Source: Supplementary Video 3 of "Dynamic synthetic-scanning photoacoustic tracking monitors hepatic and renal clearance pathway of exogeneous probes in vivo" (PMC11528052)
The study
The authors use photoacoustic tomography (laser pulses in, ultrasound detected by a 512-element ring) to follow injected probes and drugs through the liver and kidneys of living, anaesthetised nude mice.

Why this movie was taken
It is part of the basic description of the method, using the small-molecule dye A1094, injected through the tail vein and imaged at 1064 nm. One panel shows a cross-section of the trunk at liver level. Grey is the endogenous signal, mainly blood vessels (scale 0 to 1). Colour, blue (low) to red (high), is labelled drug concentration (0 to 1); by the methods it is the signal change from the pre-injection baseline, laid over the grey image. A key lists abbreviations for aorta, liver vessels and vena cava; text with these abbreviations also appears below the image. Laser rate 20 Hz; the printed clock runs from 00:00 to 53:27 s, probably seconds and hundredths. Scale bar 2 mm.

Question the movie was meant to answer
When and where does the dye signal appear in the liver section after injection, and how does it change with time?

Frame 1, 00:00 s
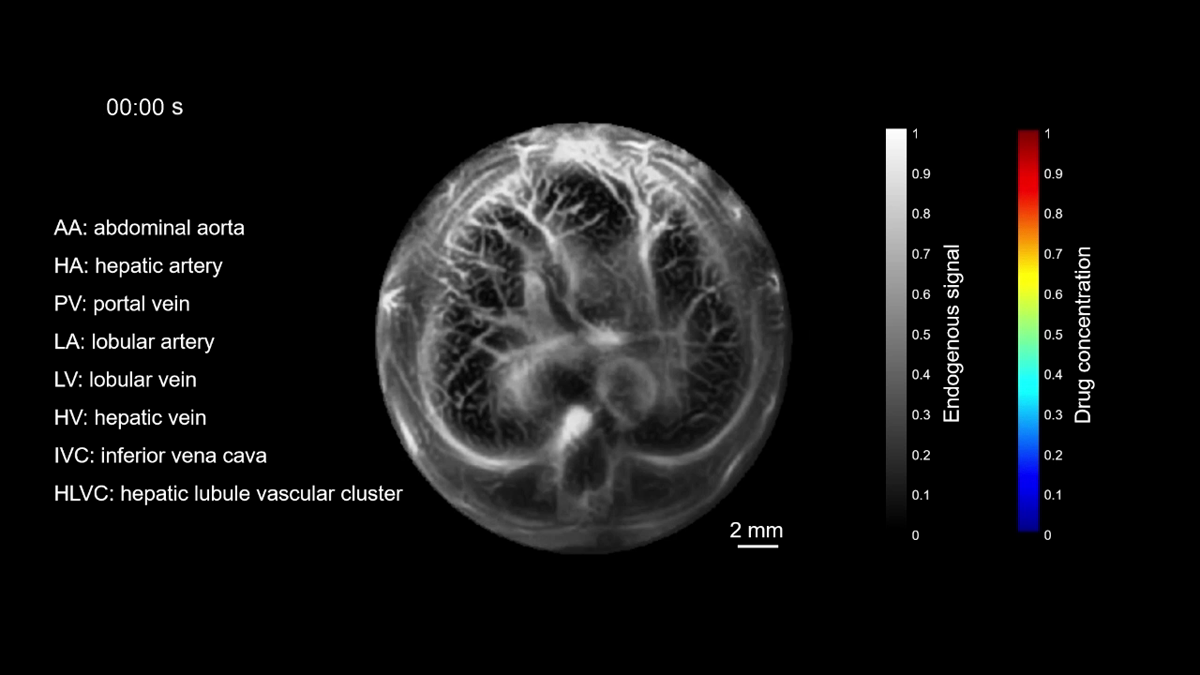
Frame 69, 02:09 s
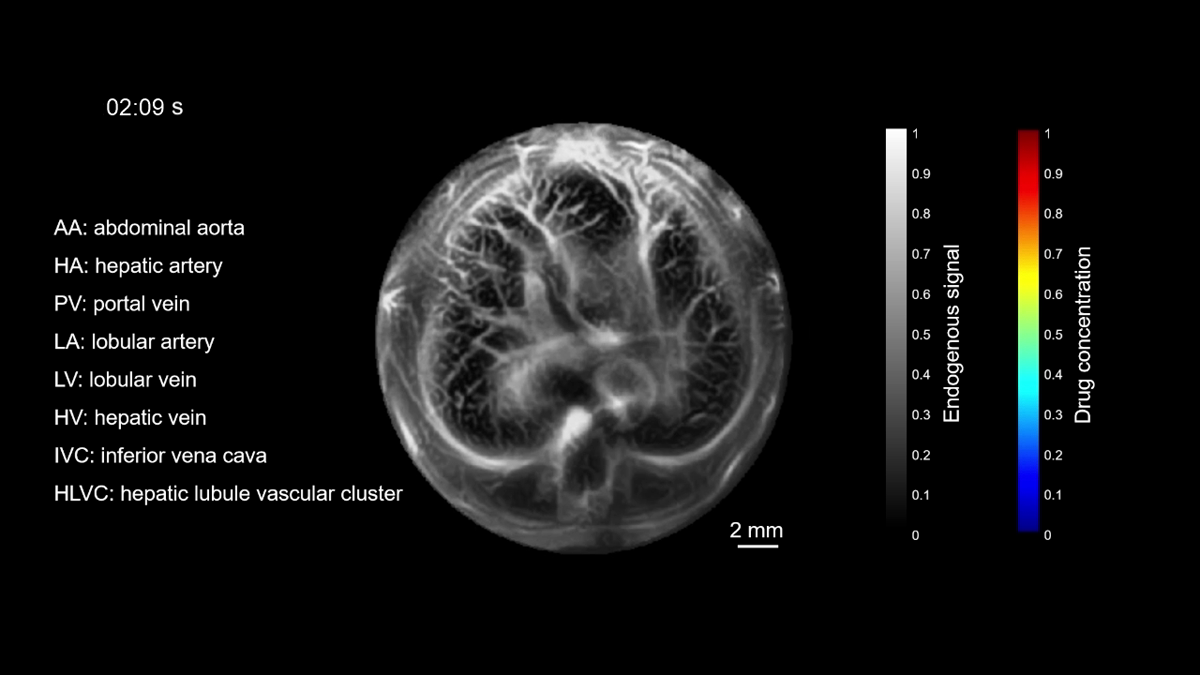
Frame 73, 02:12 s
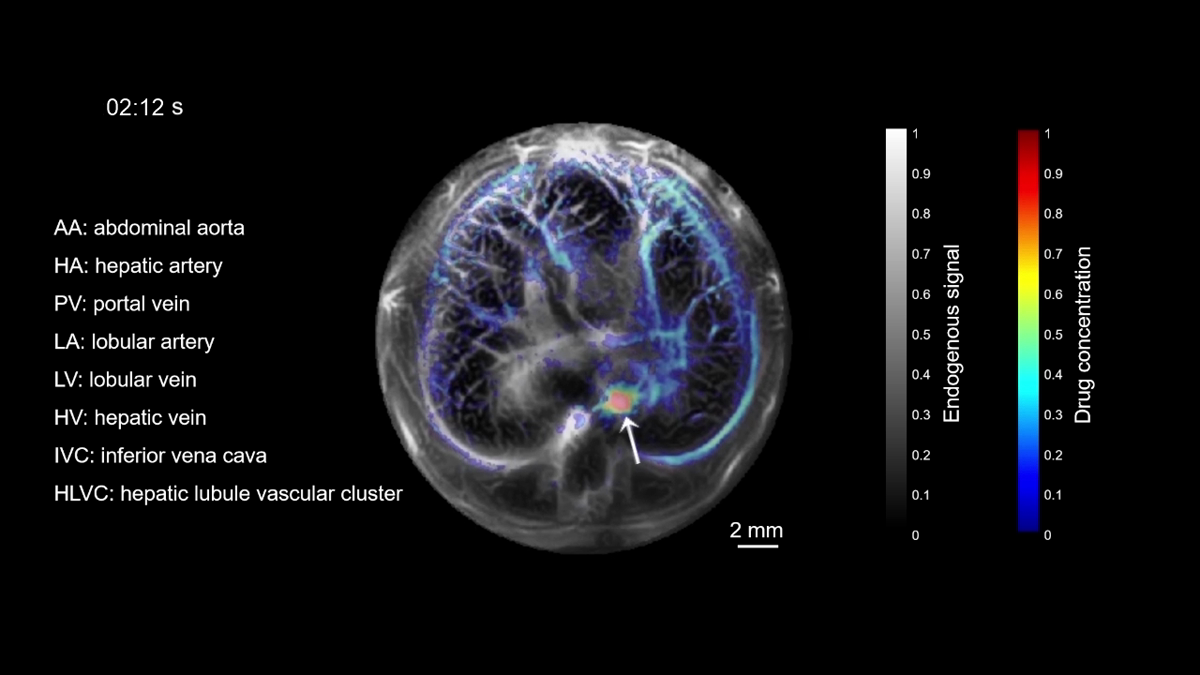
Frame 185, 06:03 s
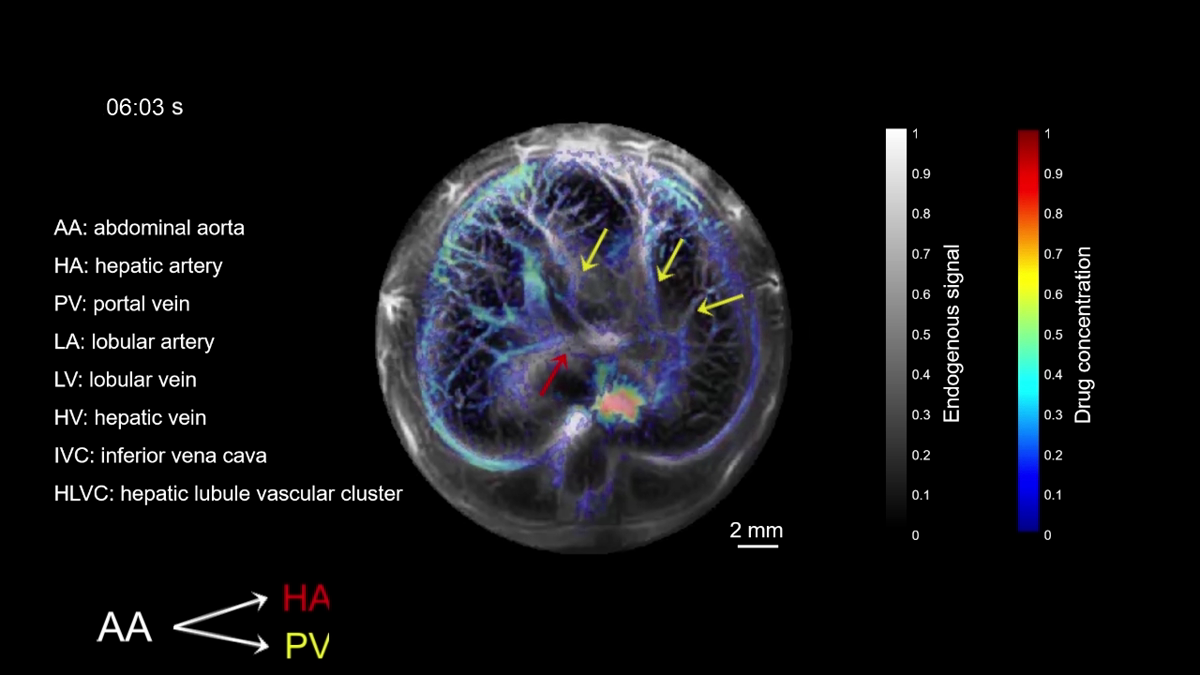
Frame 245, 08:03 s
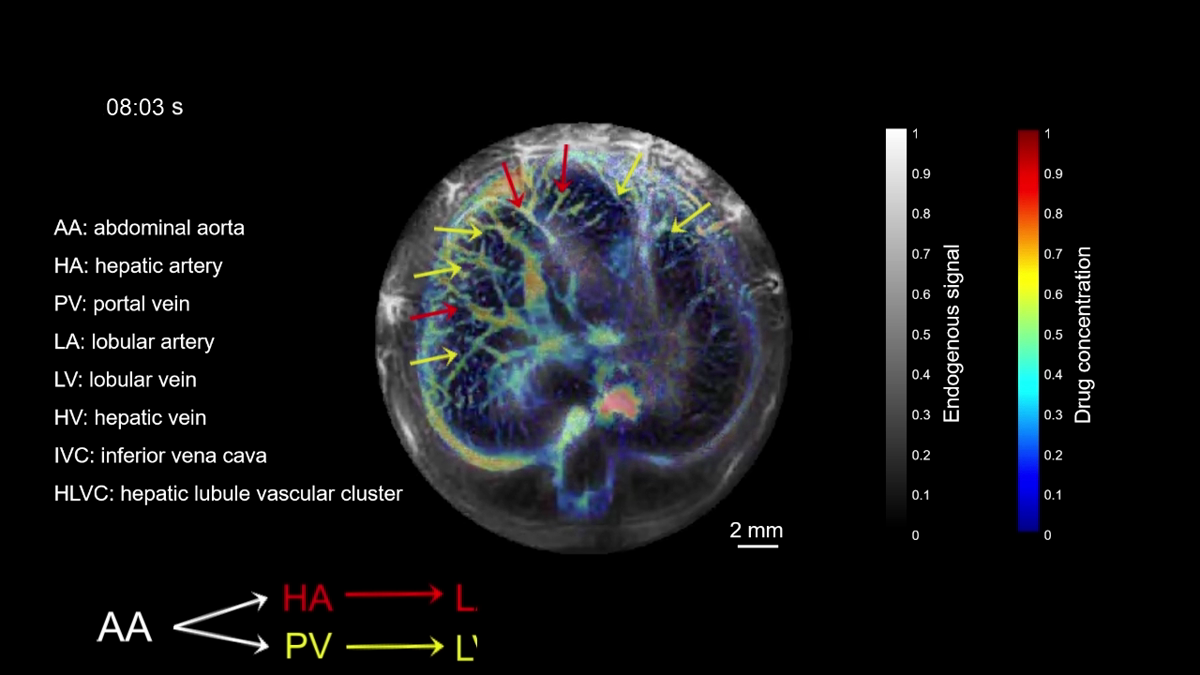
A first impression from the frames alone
The aorta is nearly invisible before dye, so low sensitivity there may explain its later low reading. Seen: at 00:00 the vena cava oval is among the brightest structures, but the aorta's site shows only the faint edge of the ring-like structure. At 18:15 and 20:00 a pale remnant remains there; by 23:06 the grey layer as well as the drug signal is low. Known: both vessels carry haemoglobin, and oxygenated blood absorbs at least as well as venous blood at 1064 nm. Inference: the system may detect the aorta poorly (depth, fluence, gas or stomach nearby, pulsation, out-of-plane position). Only a highly concentrated first pass would then reach the top of the scale, and mixed blood at the caval concentration would read low. Loss in both layers also argues against baseline subtraction as the only cause. The map would then not be a true concentration comparison between vessels.

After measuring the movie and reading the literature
Labelled aorta is faint, but not undetectable
In this one mouse liver movie the vessel labelled aorta is faint before dye but brightens to nearly the level of the vein when dye arrives, so it is not simply hard to detect, and because tail-injected dye should pass the vena cava first, the two vessel labels deserve checking.

No pulse trace, calibration, raw data or IVC curve is available, so sensitivity and vessel identity cannot be settled from this movie.

What is seen: before dye the labelled aorta is faint, 59 grey units against 205 for the labelled vena cava and 179 for the portal vein. The reader's main observation holds. Two supporting claims do not. Late grey at the aorta returns to its pre-dye value rather than being lost. And depth does not explain the faintness: the site is 7.4 mm deep, the cava 6.7 mm, the bright portal vein 9.6 mm, and with dye the aorta rises from 54 to 207 grey, near the cava's 217.

The view that the map is not a concentration comparison is partly supported. Around the great vessels in this one movie, late colour rises with pre-dye grey (Spearman 0.77), and the faint vessel falls near that trend after being a clear outlier in the first pass. Baseline subtraction with a threshold would produce this. But the relation is weak over the whole liver section (0.30) and kidney section (0.18), and early frames in the same crop already give 0.56. Most important, the published curves, already divided by baseline, show the aorta at about 0-10% and portal vein at 30-35% at 20-50 s (by eye). That meets the reader's refutation condition for the portal vein in this window, although later points are closer and a step near 52 s suggests registration problems.

A further question is identity. Tail-vein dye must pass the vena cava before the aorta, yet in 2 of 2 A1094 sections the vessel labelled aorta flares while the labelled cava shows no earlier flash. In the kidney section the first-lit vessel lies on the animal's right of its neighbour by the authors' own side labels, where the cava normally lies. Swapped labels would also make the brighter vessel the oxygenated one. Against this, the bright kidney vessel never colours; faint colour appears in the body wall and liver before 4 s; portal vein and oval rise almost together; kidney side arms may be renal arteries; and the liver section's orientation is assumed. In Video 6 the pattern does not repeat. I therefore put the swap at 45%.

Nearest known work, PMC12627095, already shows unequal percentage gains between blood sites after A1094. What is left is this measured case and an open labelling question. A heartbeat-frequency map of the raw 20 Hz data would help decide.

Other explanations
(a) Reader's version, true aorta poorly detected through depth, fluence or gas: 10%. For: faint baseline. Against: depth similar to the oval, deeper PV bright, rises to 207 grey with dye. Gas, pulsation and elevation focus not testable here.
(b) Labels correct; concentrated first pass, then dilute blood: 35%. For: Fig. 1k, about 450% then near zero; small early colour in liver vessels and body wall; bright kidney vessel never colours. Against: AA near 5% beside PV near 32% in mixed blood; no bolus seen first in the labelled IVC.
(c) Registration or out-of-plane drift: contributor, 25%. For: steps near 52 s and about every 60 s in Fig. 1j, AA grey 48-63 early and 71-95 at 1.7-2.2 s (may already be dye). Against: colour at oval and PV is stable late.
(d) Clipped or per-frame colour scale: contributor, 50%. For: AA first pass and PV plateau both reach the top despite 450% v 33% enhancement; arithmetic approximate because display grey is enhanced.
(e) Dye elsewhere lowers deep fluence: contributor only, untested.
Contributor percentages are not exclusive.

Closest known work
Nearest, PMC12627095 (3D-PanoPACT; opened, passages read): A1094 by tail vein over 90 s; heart changes first (about 120 s), iliac artery later (about 145 s), gains 14% v 51%. Same: percentage gain differs between blood sites, and arterial arrival follows the heart. Differs: slow infusion, no aorta/IVC comparison in those passages.
PMC4931322 (eMSOT; opened, passages read): depth-dependent fluence corrupts quantitative photoacoustic values; concerns oxygen spectra.
PMC9318812 (review; opened, passages read): pressure proportional to fluence; figures label vena cava and thoracic aorta, images not seen.
PMC13683954 (opened, no match for aorta or IVC).
PMC11528052 (source; opened): divides by baseline for curves but labels the subtraction map drug concentration.
Left as new: only the measured case in this movie, and an unproven question about the AA/IVC labels; searches 21-23, 27, 28, 33, 34, 37 found no paper raising it.

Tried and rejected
Independent grey-layer loss at the aorta: rejected. Depth as cause: rejected. A section-wide gain-versus-baseline rule: failed, 0.30 liver and 0.18 kidney. 'First before any other measured site': withdrawn, because small early colour reaches 10-25% of plateau elsewhere by 2.4-3.7 s. Video 6 as a repeat: negative. Fig. 1k,l digitisation not possible, read by eye.

